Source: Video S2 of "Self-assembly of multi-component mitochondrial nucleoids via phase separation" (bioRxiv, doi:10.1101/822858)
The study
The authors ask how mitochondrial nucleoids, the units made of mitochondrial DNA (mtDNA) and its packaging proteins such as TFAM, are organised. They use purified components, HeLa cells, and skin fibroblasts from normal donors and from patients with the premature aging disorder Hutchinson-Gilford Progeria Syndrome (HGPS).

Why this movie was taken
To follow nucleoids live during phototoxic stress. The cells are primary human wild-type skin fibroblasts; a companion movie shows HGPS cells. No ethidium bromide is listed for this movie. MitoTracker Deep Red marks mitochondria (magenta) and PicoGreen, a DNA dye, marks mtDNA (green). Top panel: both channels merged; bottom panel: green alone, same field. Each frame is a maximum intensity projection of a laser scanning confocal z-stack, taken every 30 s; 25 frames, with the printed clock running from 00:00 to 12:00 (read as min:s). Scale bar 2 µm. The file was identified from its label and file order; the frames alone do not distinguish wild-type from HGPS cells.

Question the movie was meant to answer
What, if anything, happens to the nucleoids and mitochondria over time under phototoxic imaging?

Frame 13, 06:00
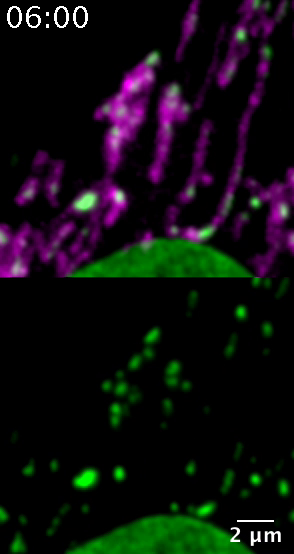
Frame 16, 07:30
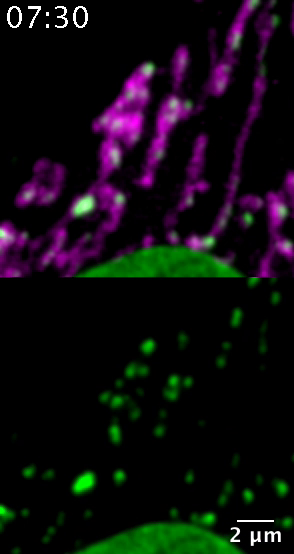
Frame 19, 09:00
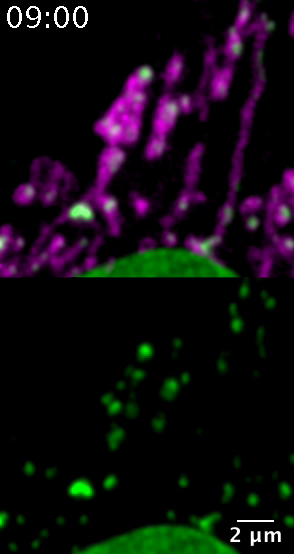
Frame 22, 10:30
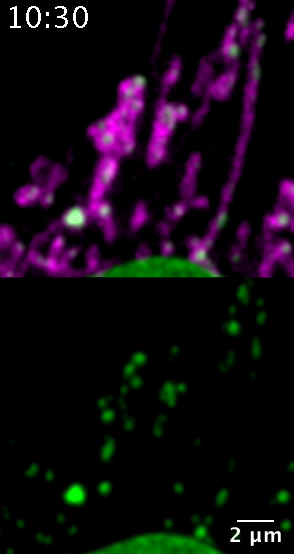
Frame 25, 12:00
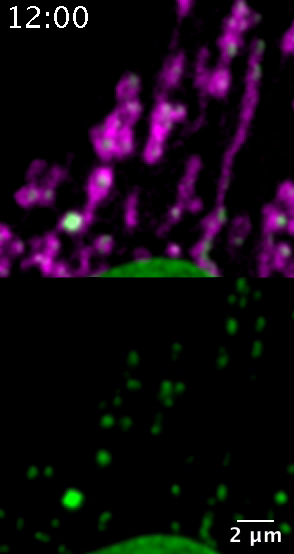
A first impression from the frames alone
Terminal bulb without detectable mtDNA is pinched off, keeps MitoTracker and becomes a short rod. The tubule's nuclear end carries a MitoTracker-rich tip with no visible PicoGreen by 07:30. It is connected by a thin neck at 08:00 and separate by 08:30. The fragment has no detectable PicoGreen through 12:00 and changes from an irregular, angular body into a short rod, without rejoining nearby mitochondria or visibly losing MitoTracker. Published work distinguishes midzone division from peripheral division, in which a small tip daughter, often lacking replicating mtDNA, is shed and can go to mitophagy. This event has that geometry, so fission under light stress may be a sorting step and not just breakage (inference). MitoTracker Deep Red can stay bound after potential falls, so the retained signal does not prove that the fragment is energised.

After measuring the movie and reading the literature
Mitochondrial tip without visible DNA breaks off
In one light-stressed human skin cell, a one-micrometre mitochondrial tip with no visible DNA dye breaks off once and stays separate for at least 3.5 minutes; DNA-free pieces like this are already described, and 12-17% of mitochondrial ends in this movie look just as DNA-free.

What cannot be tested comes first. There is no low-light control, potential dye, division marker, lysosome or Parkin marker, and no raw z-stack, and the piece is followed for only 3.5 min. Sorting, quality control and a role for light are therefore untested.

What is seen is one event in one cell. Nucleoids sit along mitochondria with gaps between them, so a cut near an end can give a piece without DNA. The tubule beside the meshwork breaks from perinuclear mitochondria at 03:30-04:00. Its new free end is a MitoTracker-rich tip with zero PicoGreen in 8 of 8 frames and the nearest nucleoid 1.6-2.7 µm away. A neck is present at 08:00, and the piece is separate at thresholds 40-50 from 08:30 to 12:00. PicoGreen stays at zero in 9 of 9 frames. The piece lengthens from 1.2 to 2.0 µm and moves 1.8 µm toward the nucleus before moving partly back. The first reader's observation holds, except that the DNA-free tip is 3.5 min older than stated.

Several measurements pull the other way. Background green is clipped to zero, some images were filtered and nucleoid peaks fade from 92 to 54.5, so a dim nucleoid is possible. At threshold 30 the piece touches haze in frame 23. Its MitoTracker relative to the parent falls from 0.76 to 0.64. Apparent area rises as it lengthens, so the rod may be a change of view.

The missing base rate was run. Over 1.5 µm, 12-17% of mitochondrial ends in this movie have no green, against 11-13% of equal windows elsewhere; in Video S4 the values are 5-9% and 7-8%. Ends recur between frames, so these are rough. DNA-free ends are not clearly enriched, and a cut that happened to fall in a nucleoid-free stretch is the simplest account. One picked event cannot exclude sorting.

One of four other movies repeats it clearly: in S4 a DNA-free end piece separates for five frames, then merges with the nucleoid-bearing body. S3 shows no clear release; S1 and S10 are uninformative.

The source paper's text and Figs 1, 4 and 6 report nucleoid fusion, not this. The nearest paper opened finds DNA-free daughters in 44.6% of 107 tail-autotomy fissions. Only the light-stressed fibroblast setting is left as new.

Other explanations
Probabilities are for separate questions and overlap.
1. Selective peripheral/quality-control fission (first reader's view): about 10%. For: small DNA-free tip daughter, nucleoid kept by parent, relative MitoTracker decline. Against: tip was DNA-free before the cut; DNA-free ends not clearly enriched; no marker of division, potential, lysosome or Parkin; no engulfment seen in 3.5 min. A count of DNA content over all divisions was not made.
2. Tension or tail-like breakage as the mechanism of the cut: about 25%. For: earlier break in the same tubule, rapid movement after release. Against: a bulb, not a drawn-out tail.
3. Dim mtDNA hidden by clipping, filtering or bleaching: about 20%. For: checks. Against: 0 already in frame 9 when bleaching is smaller; faint spots detected elsewhere.
4. Not a real release (overlap in projection, or a sub-threshold strand): about 8%. For: threshold-30 merge in frame 23. Against: neck seen, tracked every 30 s.
5. Rod shape is only a change of view of a flat body: about 30%. Apparent area rises with length, which fits this.

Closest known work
Nearest, opened: PMC10998583 (PNAS 2024). Spontaneous tail-autotomy fission in COS-7: of 107 events 44.6% of disconnected tubules lacked mtDNA while bodies kept most of it; force-made mtDNA-null fragments fused in 58.6% within 300 s, and Parkin later marked null ones. Same: DNA-free end daughter, nucleoid kept by the parent; S4's rejoining matches the fusing fate. Differs: thin tail, TFAM-GFP, COS-7, engineered force for the fates; here a bulb, PicoGreen, light-stressed fibroblast. What is left as new: only the setting (n = 1).
Opened: PMC8610998. Semi-regular nucleoid spacing in fibroblasts, also by PicoGreen; fission affects it. No shed tips in passages read.
Abstract only: PMC7478960, nucleoids carried into tubules, the opposite outcome; PMC3654481, yeast division linked to mtDNA.
The midzone/peripheral fission paper was searched for and not returned; that comparison is general knowledge.

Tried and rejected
Panel misalignment: offset 0,0. Field drift as the motion: about 0.25 µm along the axis against 1.8 µm. MitoTracker loss: not absolute, but relative decline. First base rate, green-free discs over all mitochondria, 12-16% at the matching radius, replaced by an end-specific one. Whole-panel green loss as bleaching: confounded by the nucleus leaving, remeasured outside it. Automatic lists of small DNA-free pieces mix cropped or out-of-focus pieces and were not used as fission counts. Tests that could not be run: low-light comparison, potential dye, division or mitophagy markers, raw z-stack, longer follow-up.

